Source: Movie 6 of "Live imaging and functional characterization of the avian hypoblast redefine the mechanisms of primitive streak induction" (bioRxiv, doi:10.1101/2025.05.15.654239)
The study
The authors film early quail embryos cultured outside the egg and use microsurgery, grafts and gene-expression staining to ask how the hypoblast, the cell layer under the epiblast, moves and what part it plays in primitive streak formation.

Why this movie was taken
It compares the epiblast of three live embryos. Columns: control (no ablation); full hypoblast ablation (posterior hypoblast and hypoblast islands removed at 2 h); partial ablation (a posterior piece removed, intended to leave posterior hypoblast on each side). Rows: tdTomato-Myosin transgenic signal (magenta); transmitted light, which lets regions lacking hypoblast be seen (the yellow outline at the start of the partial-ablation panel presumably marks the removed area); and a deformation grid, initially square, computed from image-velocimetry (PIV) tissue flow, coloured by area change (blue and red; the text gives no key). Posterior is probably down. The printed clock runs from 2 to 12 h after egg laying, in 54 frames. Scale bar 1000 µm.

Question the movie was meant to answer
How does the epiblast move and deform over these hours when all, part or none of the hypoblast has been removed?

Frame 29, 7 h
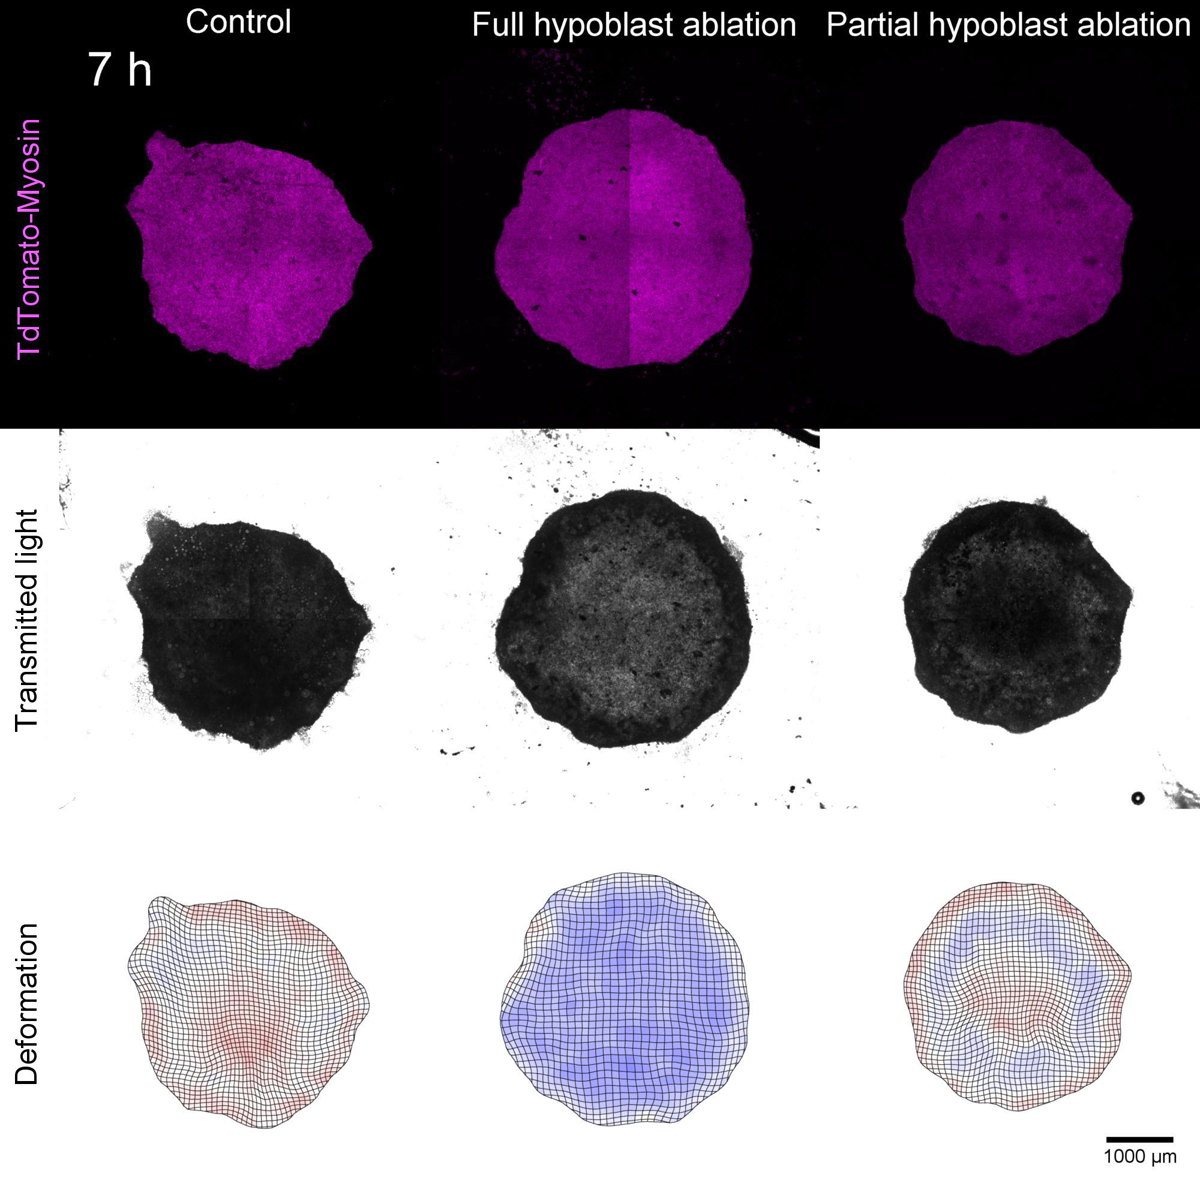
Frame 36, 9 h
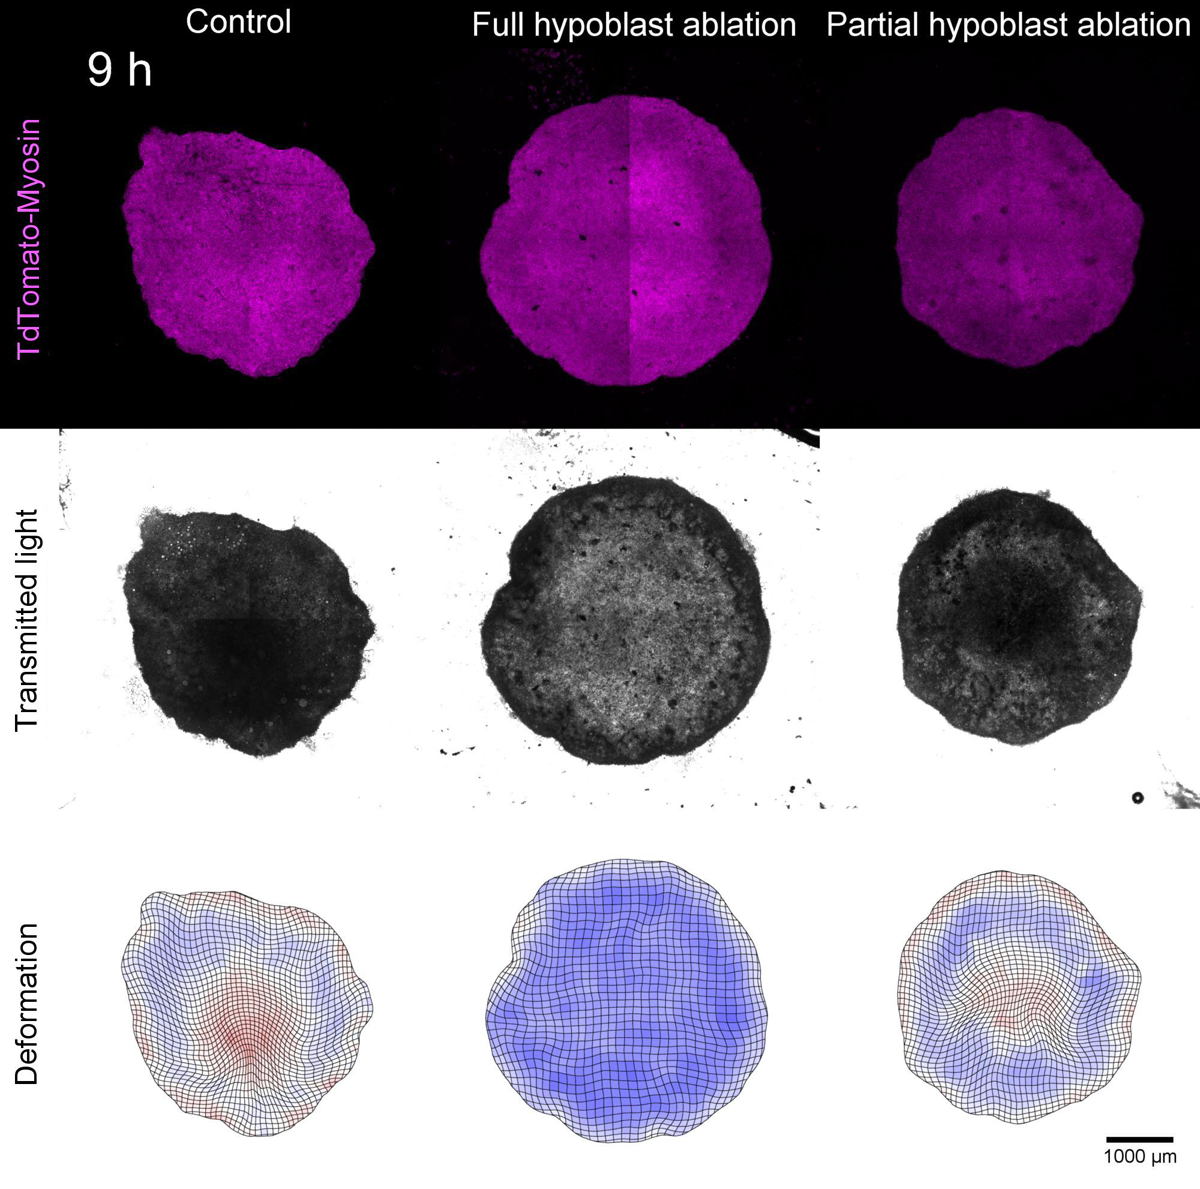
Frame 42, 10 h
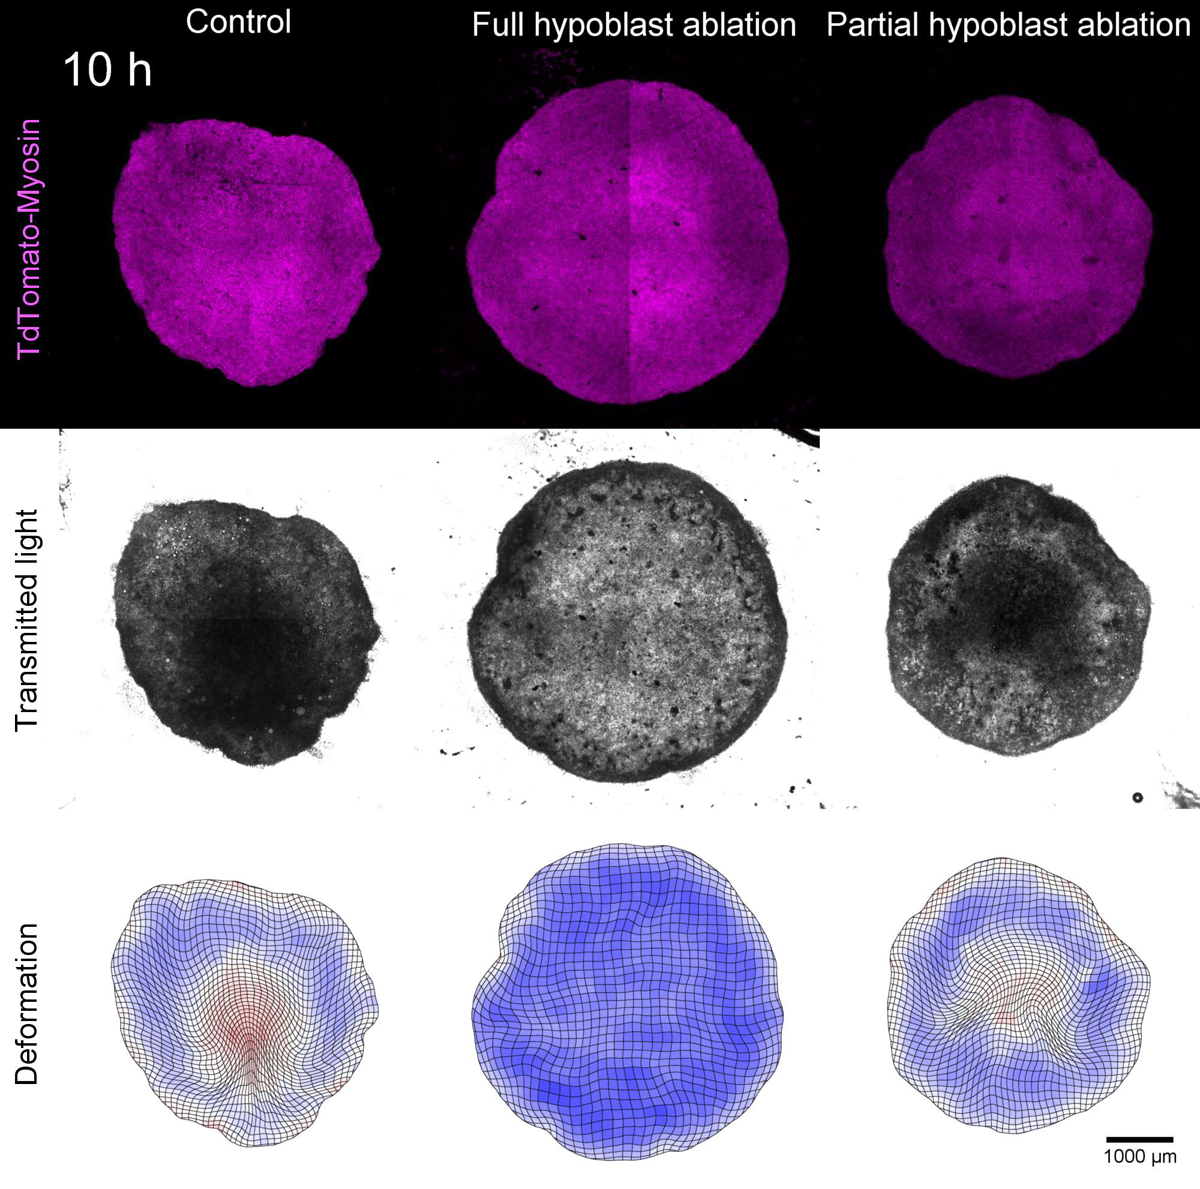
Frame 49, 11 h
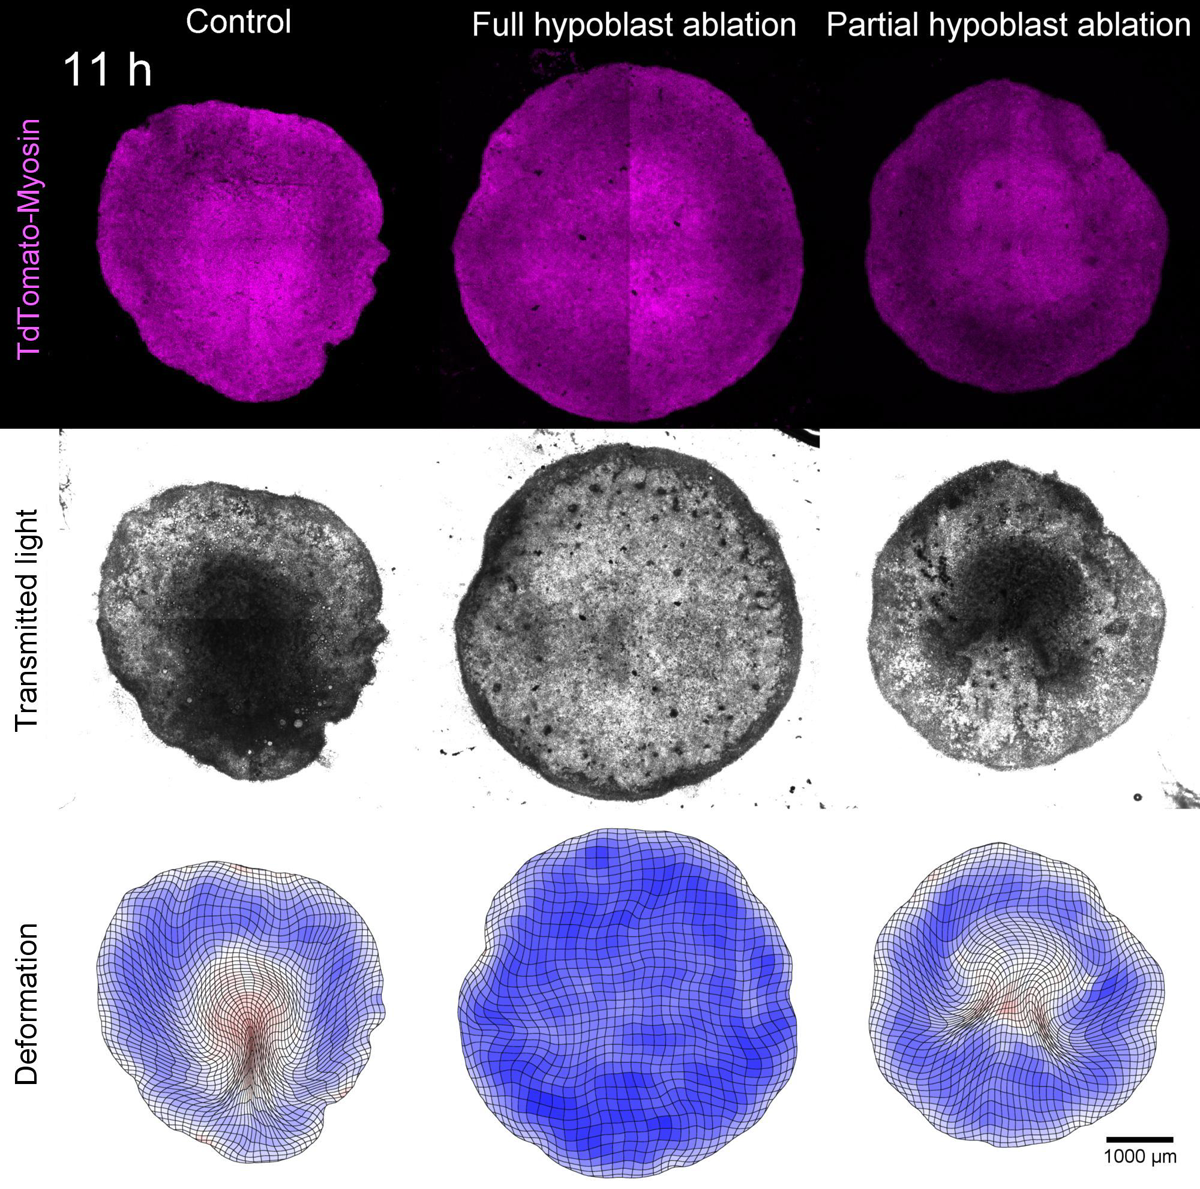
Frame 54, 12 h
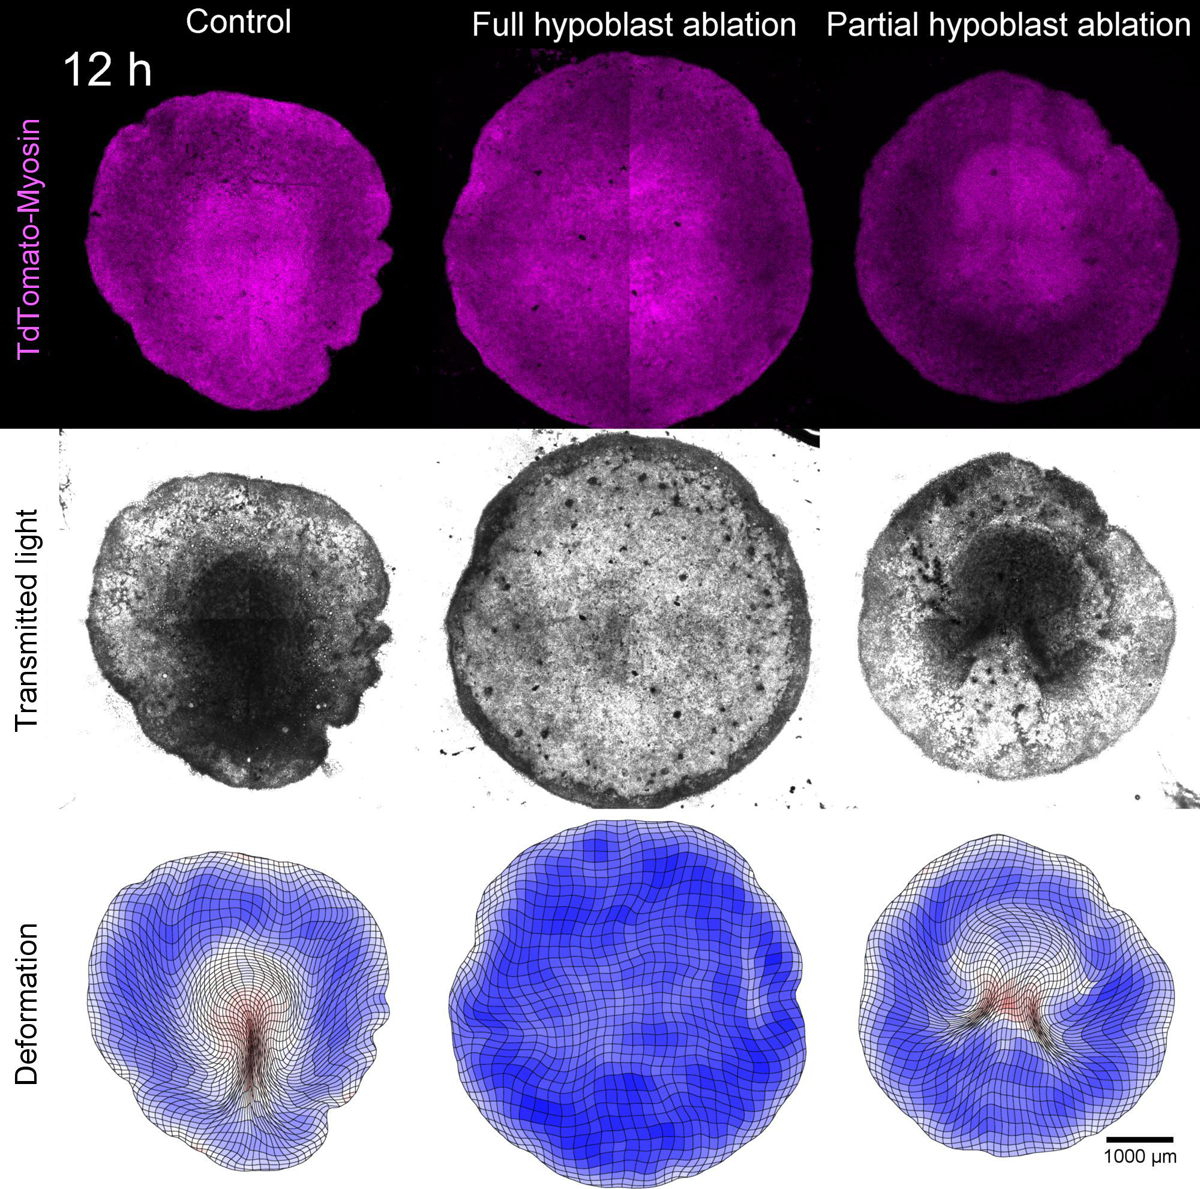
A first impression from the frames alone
Two convergence sites are served by a single pair of vortices. Seen: the grid shows two pinches, matched by dark arms, but the flow looks like one mirror pair of whorls around one midline anterior stream. Known: in avian embryos one streak normally forms with two counter-rotating flows. Inference: two independent streaks might each be expected to organise their own flow pair, giving four whorls. Here the global circulation appears unsplit while local convergence is split. The large-scale flow and the site of convergence may therefore be separable, with the hypoblast setting mainly the second.

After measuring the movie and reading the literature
Two streak-like pinches share one whirlpool pair
In one quail embryo with a gap cut in its hypoblast, two streak-like pinches form but the surrounding tissue still turns as a single left-right pair of whirlpools; why it stays single is not settled.

When part of the posterior hypoblast is removed from an early quail embryo, two primitive streaks can form; the paper reports this in 7 of 11 embryos, with two NODAL domains. Does each streak organise its own pair of counter-rotating flows?

Three tests that would settle the cause are missing: replication (only one such embryo is filmed), force or myosin maps across the gap, and gaps of other widths. A fourth, a simple viscous-sheet model with contractile lines at the measured pinches, was run and did not reproduce a single pair: it gave four or five extrema in 6 of 6 runs. It also gave four for the control, which shows two, so it is a poor judge.

What is seen is clear. In this one embryo a single left-right pair dominates all five windows from frame 22 to 54, as in the control, and the raw fluorescence and transmitted-light images agree. Through frame 48 one anterior stream runs between the pinches, with tissue moving inward from both sides; later it is a plateau. An inner pair of about 30 um/h would have shown in the vorticity; weaker ones remain possible. Convergence is split, though less cleanly than the grid suggests. A central compression peak persists until frame 48, and only the last window shows just two ridges, by then 0.95 mm apart, down from 1.45 mm.

The first reader inferred that large-scale flow and convergence site are separable, with the hypoblast setting mainly the site. This cannot be told from the movie. How many whorls two streaks should make depends on their spacing and angle. One reading is that two close, tilted sites share one circulation in a connected sheet. Another is that a tensile arc stays continuous across the gap; it is the only tested geometry with exactly two whorls, in 3 of 3 windows, but it fits sideways motion badly and does not explain two pinches. Against the hypoblast setting only the site, the single fully ablated embryo loses the stable pair, keeping weaker shifting rotation. The authors also say NODAL induces the flows.

Related cases exist: a spontaneous chick twin whose streaks interact through their flows and merge, and an induced second axis whose flow overrides the first while both streaks extend. What is left as new is the flow count beside a hypoblast gap, in one embryo. Its cause is untested.

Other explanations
1) One posterior tensile arc, continuous across the hypoblast gap, drives the pair while tissue below the gap fails to join a midline streak. About 0.35. FOR: the only tested geometry giving exactly two whorls (3 of 3 windows), r=0.90, 0.87, 0.87, steadier than the arms; arcs with a 25- or 45-degree gap give 4-6 extrema and lower r; the central compression peak persists to frame 48. AGAINST: lateral-velocity correlation is only 0.02-0.29; unfitted geometry; an uninterrupted arc does not itself explain two pinches.

2) Flow and convergence set by separate cues, with the hypoblast setting mainly the site (the reader's reading). About 0.12. FOR: descriptively, flow is unsplit and convergence split; PMC11087055 uncouples flow and streak by other means. AGAINST: full ablation removes the stable pair (1 of 1); the authors say NODAL induces the flows.

3) Inner whorls present but below about 13-30 um/h. About 0.05.

4) PIV or smoothing artefact. About 0.03: raw channels agree and injected inner whorls are recovered.

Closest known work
Nearest: PMC10699781 (passages read; its figures and movies not seen). A spontaneous chick twin from a split precursor region, where two streaks interact through their flows and merge, in experiment and model. Same: two sites, interacting flow, approach. Differs: no surgery; whorl number not stated in the passages read.

PMC11087055 (sections read): ectopic Vg1 opposite the normal posterior; pairs start at both axes, the induced one takes over, both streaks extend. Same: flow and streak need not match one to one. Differs: sites about 180 degrees apart.

PMC11424473 (sections read): after bisection, contraction foci form one or two streaks through margin tension. Differs: the epiblast itself is cut.

PMC11831138 (abstract opening only): normal chick flow asymmetry.

Left as new: the whorl count and flow profile around two streaks next to a hypoblast gap, in one embryo.

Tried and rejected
Rejected: the cancellation-only account (parallel lines at 40-70 px matched a midline line), because at the measured positions the model gives 4-5 extrema, not 2. Rejected: extremum counting as sole proof, since it hides inner pairs up to about 127 um/h. Rejected: ranking arc and arms by correlation alone; each wins on some measures. Rejected: an order of cause. The pair is present before frame 36, but so is the control's, and before about 3 h the partial embryo shows a single extremum. Failed: grid-point advection (tracks caught by the scale bar), drift registration, one crashed script. Raw-image flow has lower magnitude than grid flow in the control (slopes 0.65-0.77; 0.82-1.01 in the partial embryo), so raw speeds are not used.

